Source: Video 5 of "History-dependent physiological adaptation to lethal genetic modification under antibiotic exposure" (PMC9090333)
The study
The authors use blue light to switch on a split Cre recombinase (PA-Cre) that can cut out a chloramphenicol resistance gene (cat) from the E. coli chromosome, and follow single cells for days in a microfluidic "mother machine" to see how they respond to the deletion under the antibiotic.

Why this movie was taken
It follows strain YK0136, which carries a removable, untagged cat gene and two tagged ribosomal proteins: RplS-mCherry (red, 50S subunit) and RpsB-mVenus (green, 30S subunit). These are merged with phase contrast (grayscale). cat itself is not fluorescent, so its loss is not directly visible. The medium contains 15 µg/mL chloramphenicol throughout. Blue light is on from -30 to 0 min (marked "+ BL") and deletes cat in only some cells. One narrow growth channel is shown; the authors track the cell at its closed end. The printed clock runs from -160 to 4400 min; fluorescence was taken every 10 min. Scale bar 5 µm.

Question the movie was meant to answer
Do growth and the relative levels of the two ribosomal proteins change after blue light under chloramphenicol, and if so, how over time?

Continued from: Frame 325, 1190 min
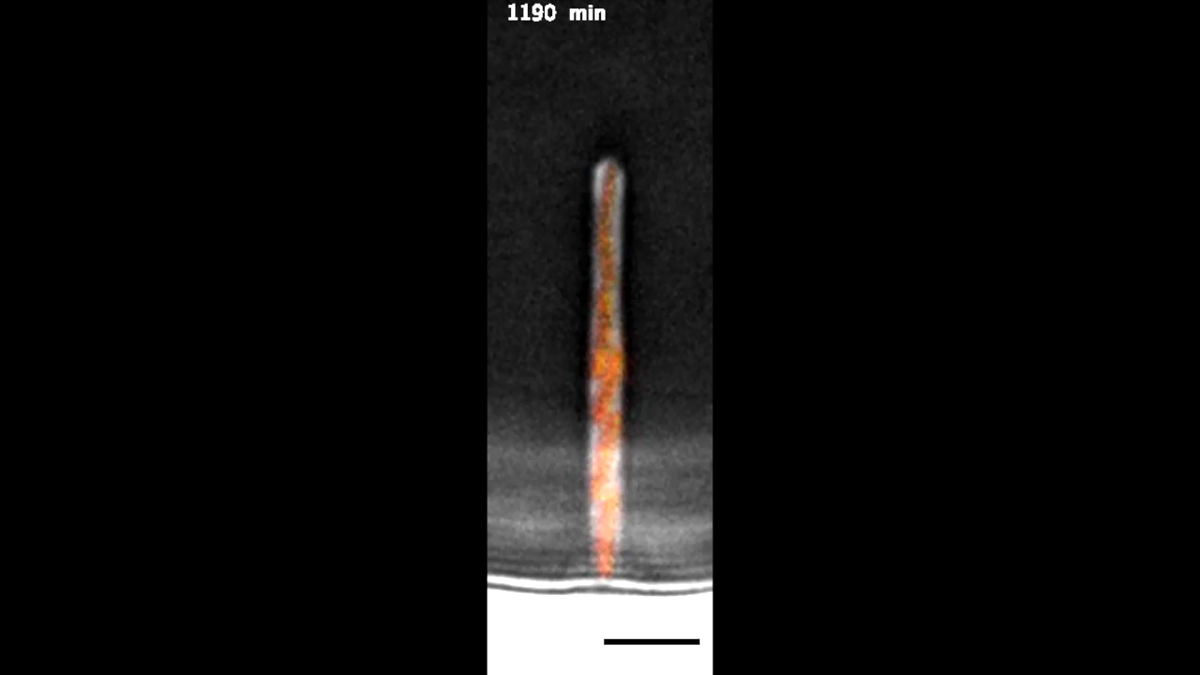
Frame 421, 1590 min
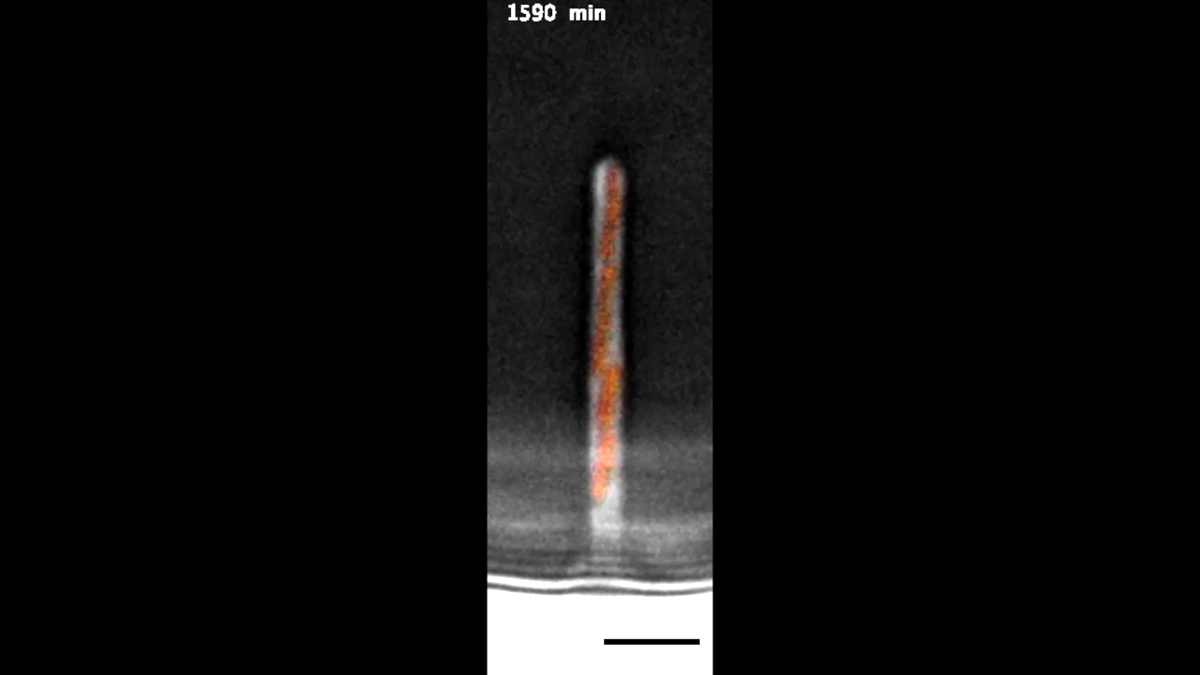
The cells are still growing and dividing under chloramphenicol, but more slowly. The closed-end cell, roughly 8 µm long at 1320-1330 min, has probably divided: at 1340 min two segments of about 4 and 4.5 µm lie offset where it ran continuously, so its length at 1190 min reflected an approaching division. The inner daughter then gains roughly a micrometre by 1590 min, which if all elongation means doubling in about 10-11 h rather than 5 h.

Outer cells are lost to the flow by 1250 and 1300 min. The file then regains only about 2.5 µm by 1520 min, compared with 5 µm in the previous 150 min. Its outermost cell runs out through the mouth at 1580 min and is gone by 1590 min, while inner junctions hold or advance.

RplS-mCherry dominates more strongly, at about four times the pre-light ratio, and the closed-end daughter is the most skewed. Both signals fall over this interval, RpsB-mVenus by about 40% and RplS-mCherry by about a quarter, so the change is mainly loss of RpsB relative to dilution, not a surge of RplS. Division probably halves any remaining *cat* enzyme per cell without changing its concentration; growth and decay would lower that, exposing more 50S subunits.

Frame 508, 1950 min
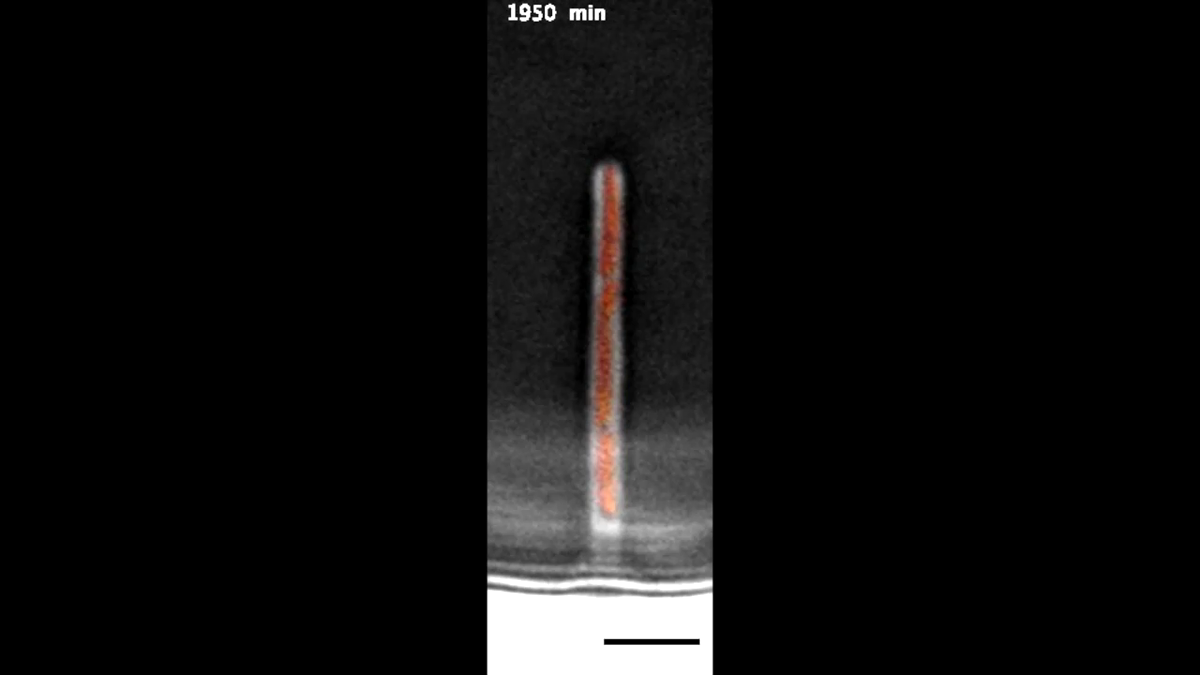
The cells are still growing and shedding outer cells, with RplS-mCherry now further ahead of RpsB-mVenus. The file advances about 3.5 µm by 1850 min, and its outermost cell is gone by 1860 min. The outward step at 1660-1680 min is too abrupt for growth alone: the closed-end cell briefly sits away from the channel end, so the file slid, and cells straightening into single file also lengthened it.

The closed-end cell itself gains only about 1 µm over 360 min, reaching nearly 6 µm. That would mean doubling in roughly a day, slower than the 10-11 h estimated earlier, though its outer boundary is blurred. No division of it is evident.

By 1890-1950 min the inner, mid-file and outer cells are all more skewed than at 1590 min, with a ratio about five times the pre-light value. RpsB-mVenus has fallen by another third while RplS-mCherry has fallen less. This fits further loss of *cat* enzyme, greater chloramphenicol binding to 50S subunits and almost no replacement of RpsB. Slow mCherry maturation cannot explain it: letting all mCherry mature should raise the signal by no more than about twofold, and RplS-mCherry is declining here.

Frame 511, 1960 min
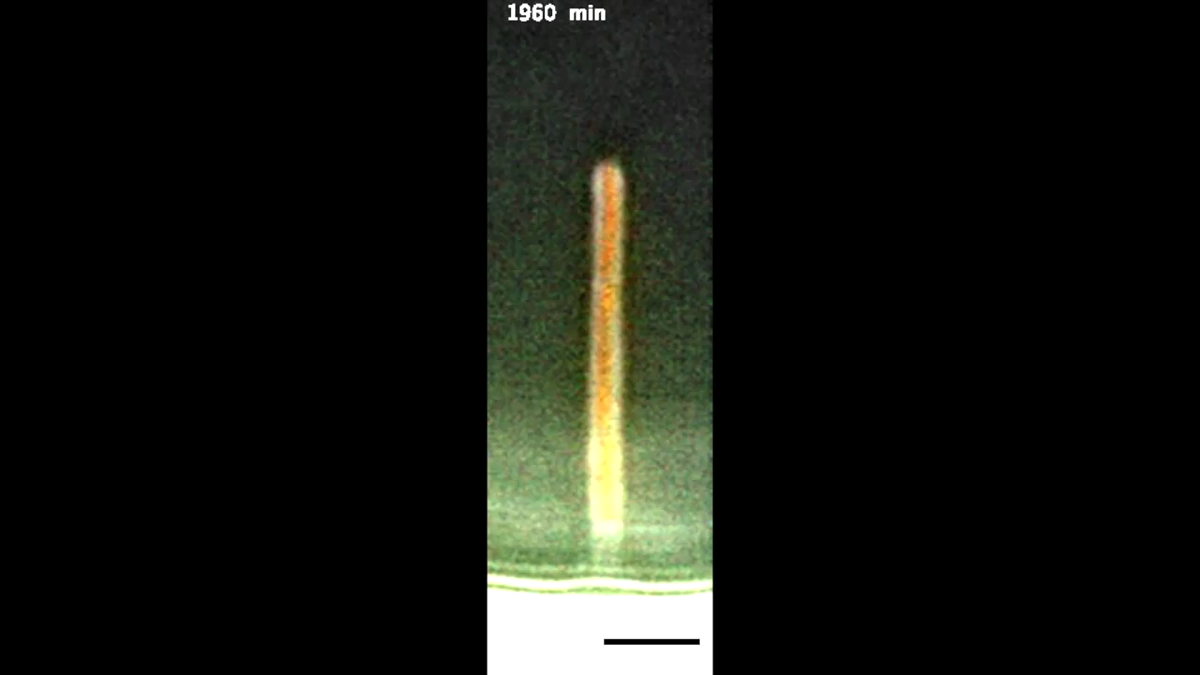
The cells did not visibly change over these 10 min, and their apparent swing toward RpsB-mVenus is not a recovery of 30S protein. Both reporter channels jump at once, the mVenus channel most, and the cell-free areas beside the channel and toward the mouth brighten too, so the cause is probably a change in illumination or detection. Cells taking many hours to double would add only a percent or so of new protein in 10 min, and a burst of synthesis in every cell at once is implausible while chloramphenicol limits translation.

The file keeps its length and arrangement, with the closed-end cell in place and no outer cell lost, as expected from such slow growth. The innermost cells still look the most RplS-mCherry-rich, but the background is stronger toward the mouth, so that gradient cannot be read as a difference between cells. The imbalance seen at 1950 min probably persists, though it cannot be measured in this frame.

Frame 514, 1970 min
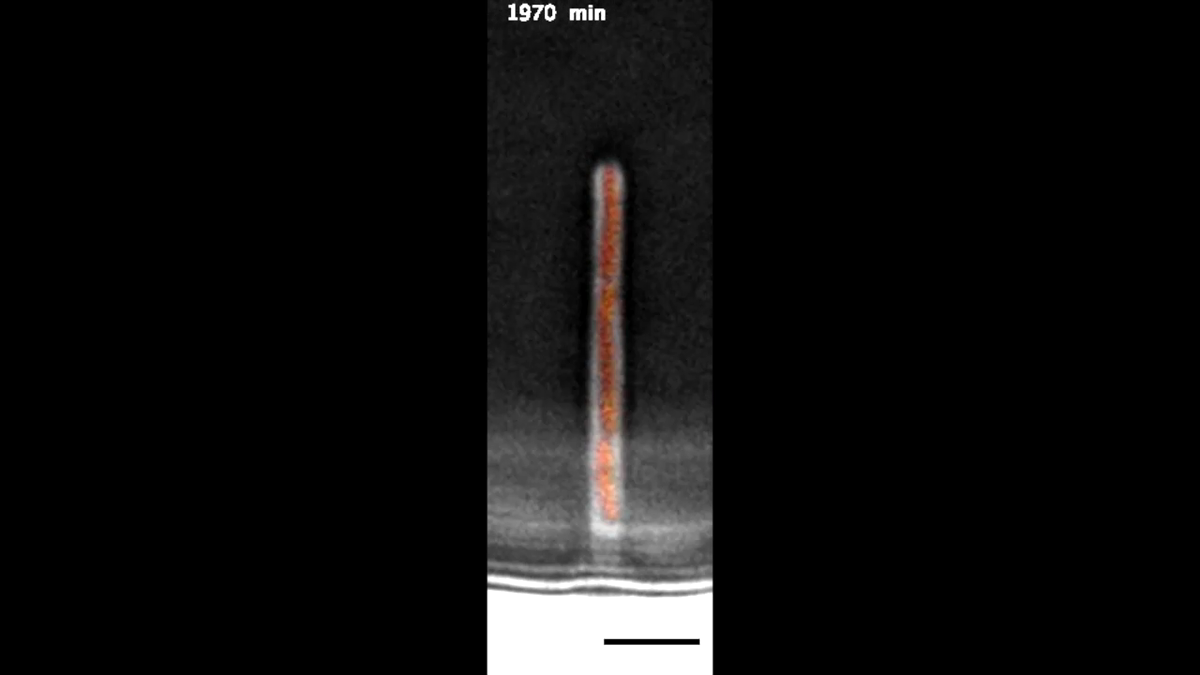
The cells still carry the RplS-mCherry-rich imbalance seen at 1950 min, so the mVenus-channel rise at 1960 min was a one-frame background change, as suspected, and not new RpsB. The added signal has gone from the cell-free areas and the cells together. Real RpsB-mVenus could hardly be made and then removed throughout the file in 20 min, because ribosomal proteins are generally stable and growth this slow would barely dilute them.

RplS-mCherry now dominates from the closed-end cell to the outermost one. The strong gradient toward RpsB-mVenus at the mouth has disappeared, so it did not reflect healthier outer cells. The outermost cell's paler look comes at least partly from the brighter phase-contrast background there.

The file keeps its length and no cell is lost. The closed-end cell remains about 6 µm long, as expected over 10 min if chloramphenicol is still limiting translation; neither arrest nor recovery can be judged from so short an interval.

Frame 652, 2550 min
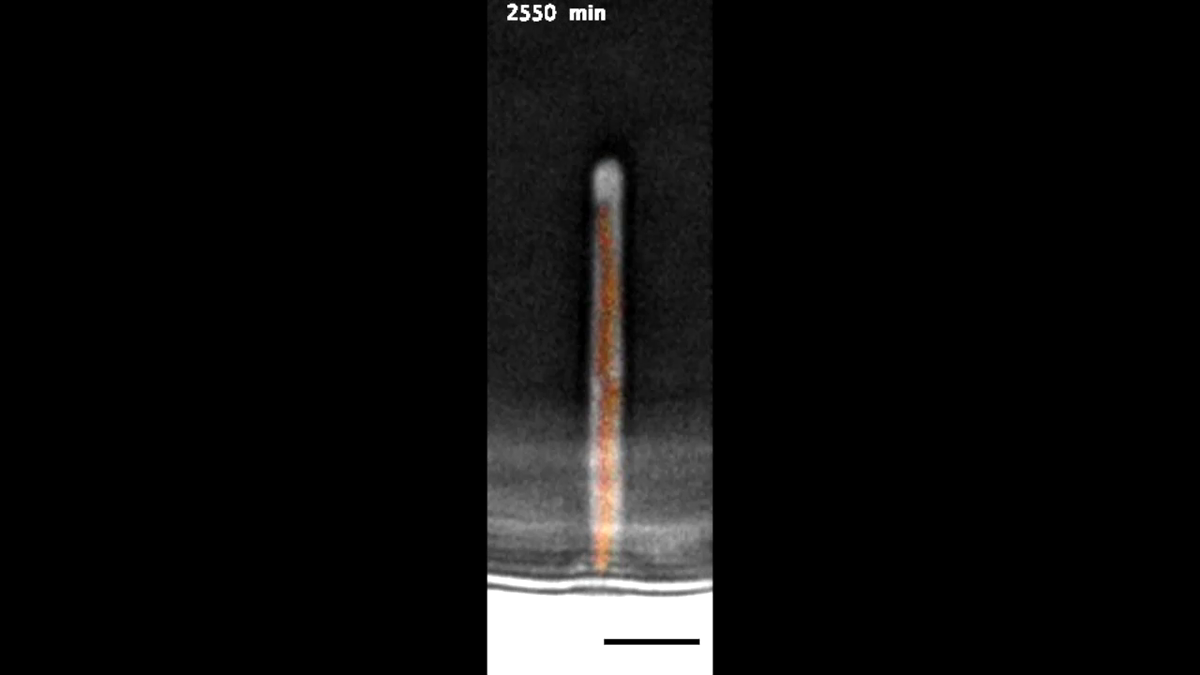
The cells are still growing under chloramphenicol, and their ribosomal proteins have begun to move back toward balance. The closed-end cell lengthens only from about 6.2 to 7.1 µm between 1980 and 2240 min, a doubling time near 22 h and among the slowest of the movie. It then quickens, reaching about 9 µm by 2480 min, or doubling in roughly 11 h, with no division resolved. The other cells behave alike: one outer cell is lost between 2220 and 2230 min, and the remaining file then lengthens from about 16 to 19 µm. At 2500-2520 min the file slides about 2 µm outward, leaving the closed end empty, so not all of its advance is growth.

The RplS:RpsB ratio peaks around 1950-2050 min at five times its pre-light value, starts down by about 2170 min and has fallen by a third at 2550 min. RpsB-mVenus rises only slightly while RplS-mCherry drops by nearly a third, over many frames and without a matching change beside the channel. Excess RplS is therefore being diluted while RpsB is again made about as fast as it is diluted. The cells may be readjusting 30S and 50S protein synthesis to a chronically inhibited state; reporter bleaching could add to the fall of mCherry.

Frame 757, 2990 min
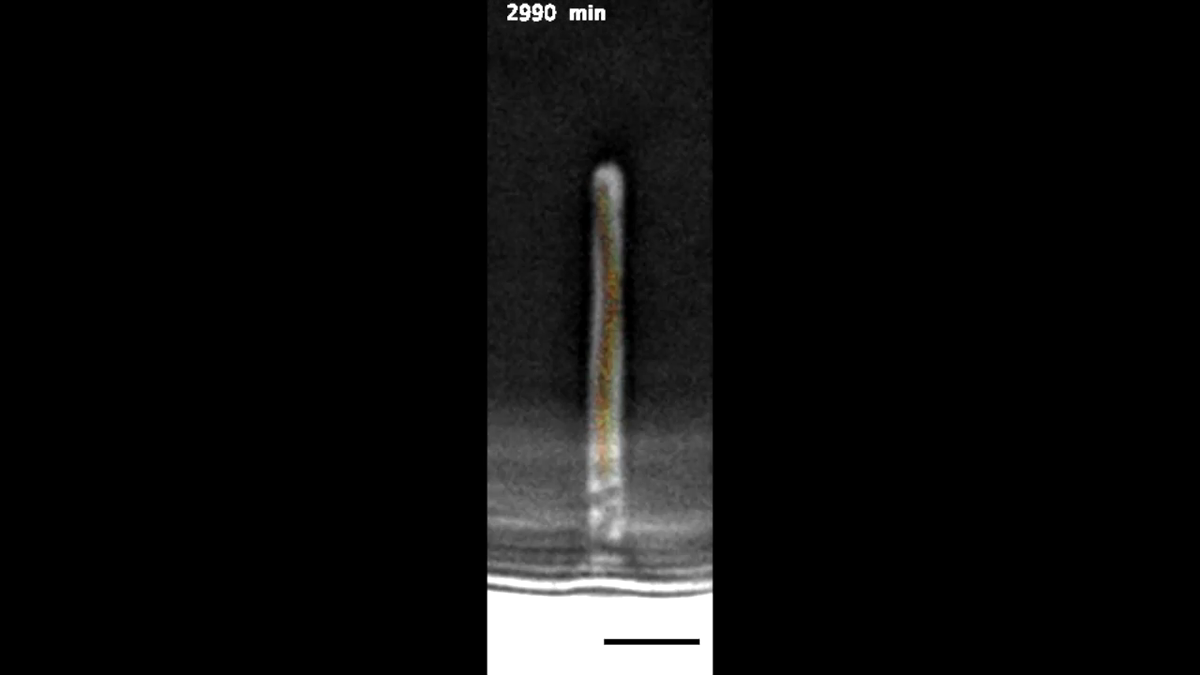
The cells keep growing slowly under chloramphenicol while their ribosomal proteins move further back toward balance. The innermost cell, or group of cells, lengthens from about 9 µm to nearly 15 µm and partly re-enters the empty closed end. If that is all elongation, its length doubles in 10-11 h, about the pace already reached by 2480 min. Divisions within it remain unresolved, so a long filament and two or more daughters are both possible. Its outer neighbours extend through the mouth by 2700 min and are lost between 2880 and 2890 min.

The RplS:RpsB ratio falls gradually to about 1.8 times its pre-light value. RplS-mCherry drops by about 40% while RpsB-mVenus holds nearly constant, so the cells are replacing RpsB as fast as growth dilutes it but are not replacing RplS. That is what correction of a 50S protein surplus should look like. Dilution at this growth rate could account for much of the RplS loss; bleaching could contribute, but would not explain a steady RpsB-mVenus. If *cat* is gone, the cells may be restoring translation without it, though a retained copy is not excluded.

Dark bodies without clear reporter signal sit near the mouth at 2990 min; they cannot be identified as descendants.

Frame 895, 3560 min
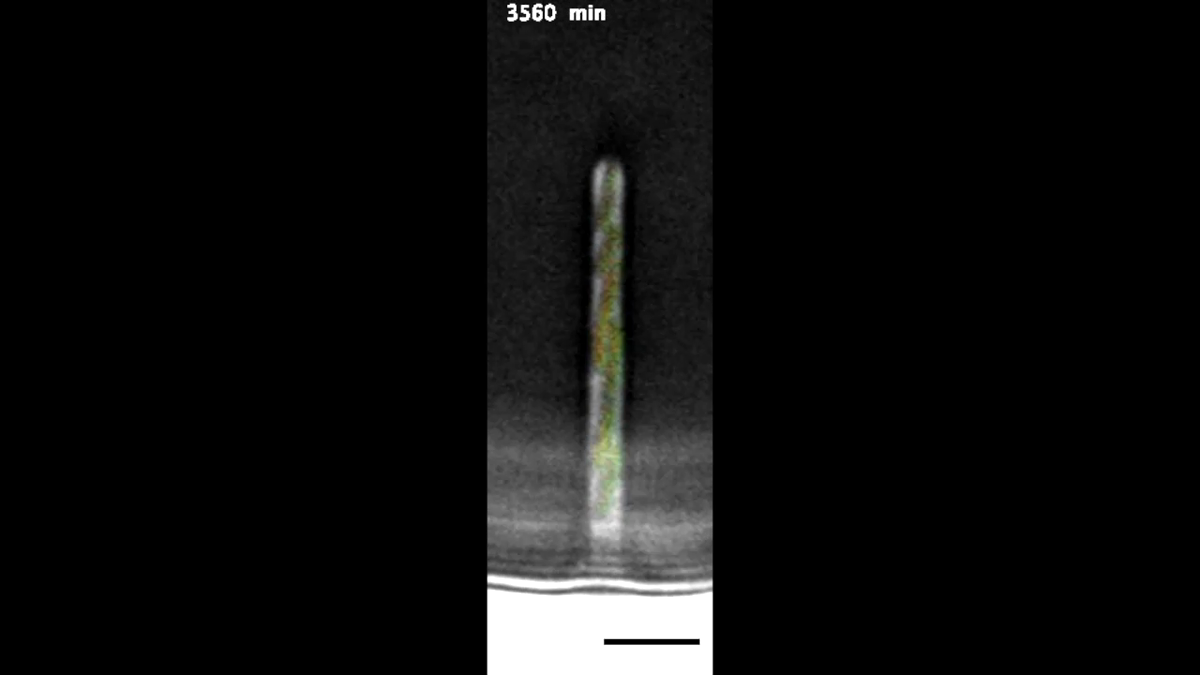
The cells are dividing and growing somewhat faster under chloramphenicol, and the RplS-mCherry excess is gone. The outer end is lost at 3120 min, and within 40 min the inner length, continuous at 3090 min, lies as offset segments meeting about 4 and 10 µm from the closed end. Several septa appearing at once suggest daughters that already existed, probably end to end, and swung apart when the file loosened. At 3140-3500 min one junction moves outward at a pace that implies doubling in about 11 h. Another moves from about 7 to 11 µm between 3270 and 3560 min, or roughly 7-8 h, though looser packing could contribute. Further outer cells are lost after 3270, 3400 and 3520 min. This is still several times slower than before the blue light.

The RplS:RpsB ratio reaches its pre-light value by about 3110 min and stays near it to 3560 min, with a mid-file stretch slightly richer in RplS. RplS-mCherry stops falling, and RpsB-mVenus nearly doubles, so new ribosomes are probably being made with matched subunit proteins. If *cat* is gone, this is physiological adaptation without the resistance gene, but a retained copy or a mutation cannot be excluded here.

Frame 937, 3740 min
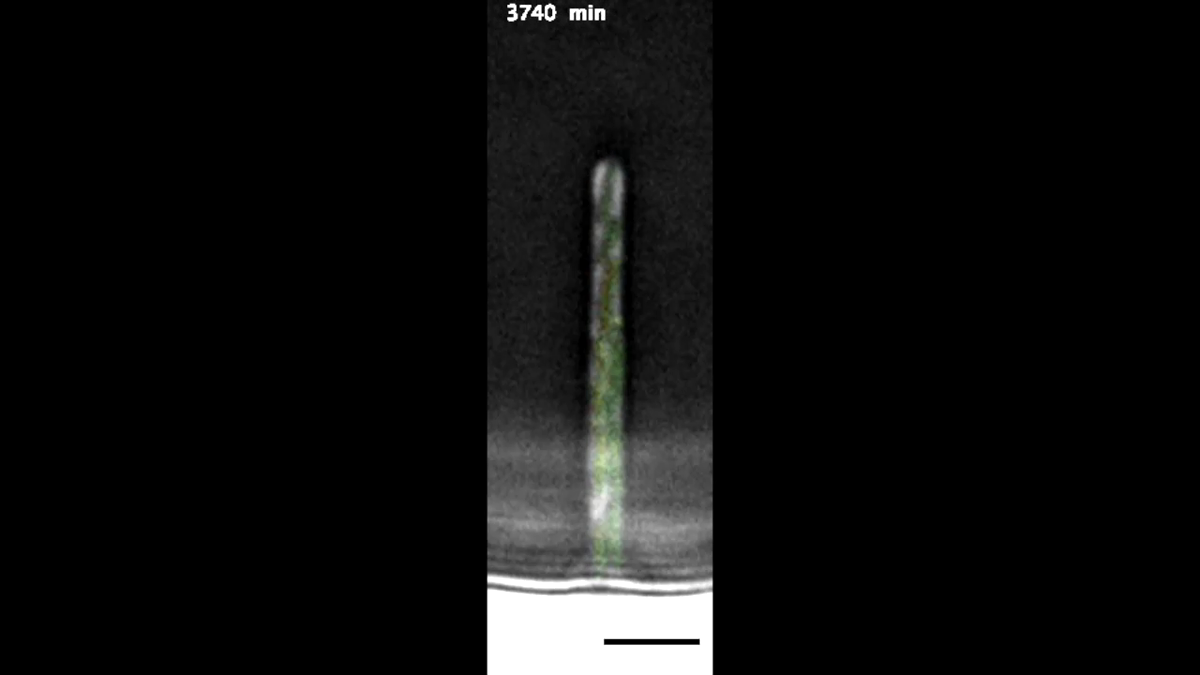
The cells are growing at least as fast as before under chloramphenicol, and their ribosomal balance now moves past its pre-light value toward RpsB-mVenus. The outermost cell edges toward the mouth until 3630 min and is gone by 3640 min. Over that first hour, a junction in the middle of the file moves from about 11 to 12.5 µm from the closed end, implying doubling in 5-6 h if all elongation, compared with the earlier 7-8 h. The file then advances from about 16 to 21 µm by 3740 min, faster still. Most of that comes after 3700 min, as side-by-side cells spread into a looser file, so repacking probably inflates it.

The RplS:RpsB ratio falls to little more than half its pre-light value, lowest in the closed-end cell; a stretch about 5-8 µm from the closed end is the least shifted. RplS-mCherry drops by about half and RpsB-mVenus much less. A surplus merely being diluted would bring the ratio back to its original value, not below it, so RplS synthesis is probably now lagging behind RpsB. The dim signal makes the low ratio imprecise, and mCherry that no longer matures fully in faster-growing cells could contribute.

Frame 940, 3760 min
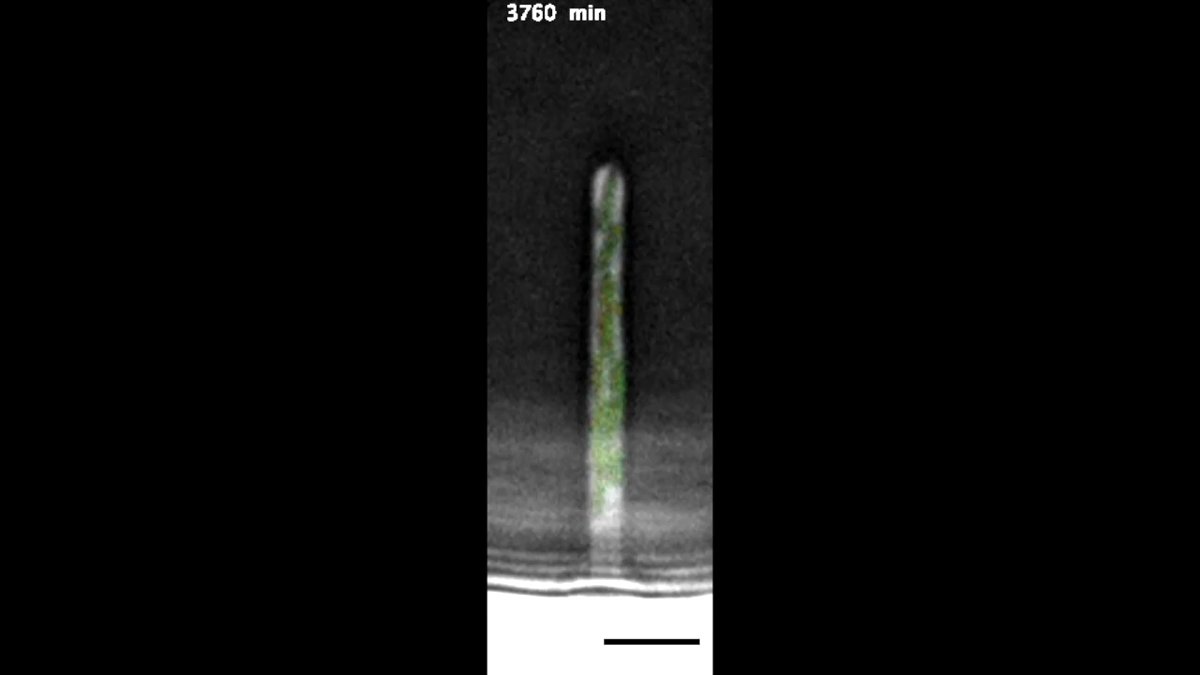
The cells have lost the outer part of their file to the flow. At 3740 min reporter signal reached the mouth, but from 3750 min it stops 3-4 µm short, leaving a file of about 18 µm and an empty outlet. At least one cell has gone, probably including the one that ran along one wall to the mouth. Such an abrupt loss fits a loosely packed outer end and supports repacking as a cause of the earlier surge; it says nothing about translation.

The inner cells have meanwhile shifted outward by up to about 1 µm, carrying the relatively RplS-mCherry-rich stretch with them, while the closed-end region stays occupied. Doubling in 5-6 h would move that stretch only about 0.3-0.4 µm in 20 min, and part of the shift belongs to a movement or refocusing of the whole field, so little of it need be growth.

Both ribosomal signals look about 60% stronger, but their ratio has not changed in any part of the file. Cells growing this slowly could not make so much ribosomal protein in 20 min, and the channel outline changes at the same time, so the brightening is optical. Subunit balance still leans toward RpsB-mVenus.

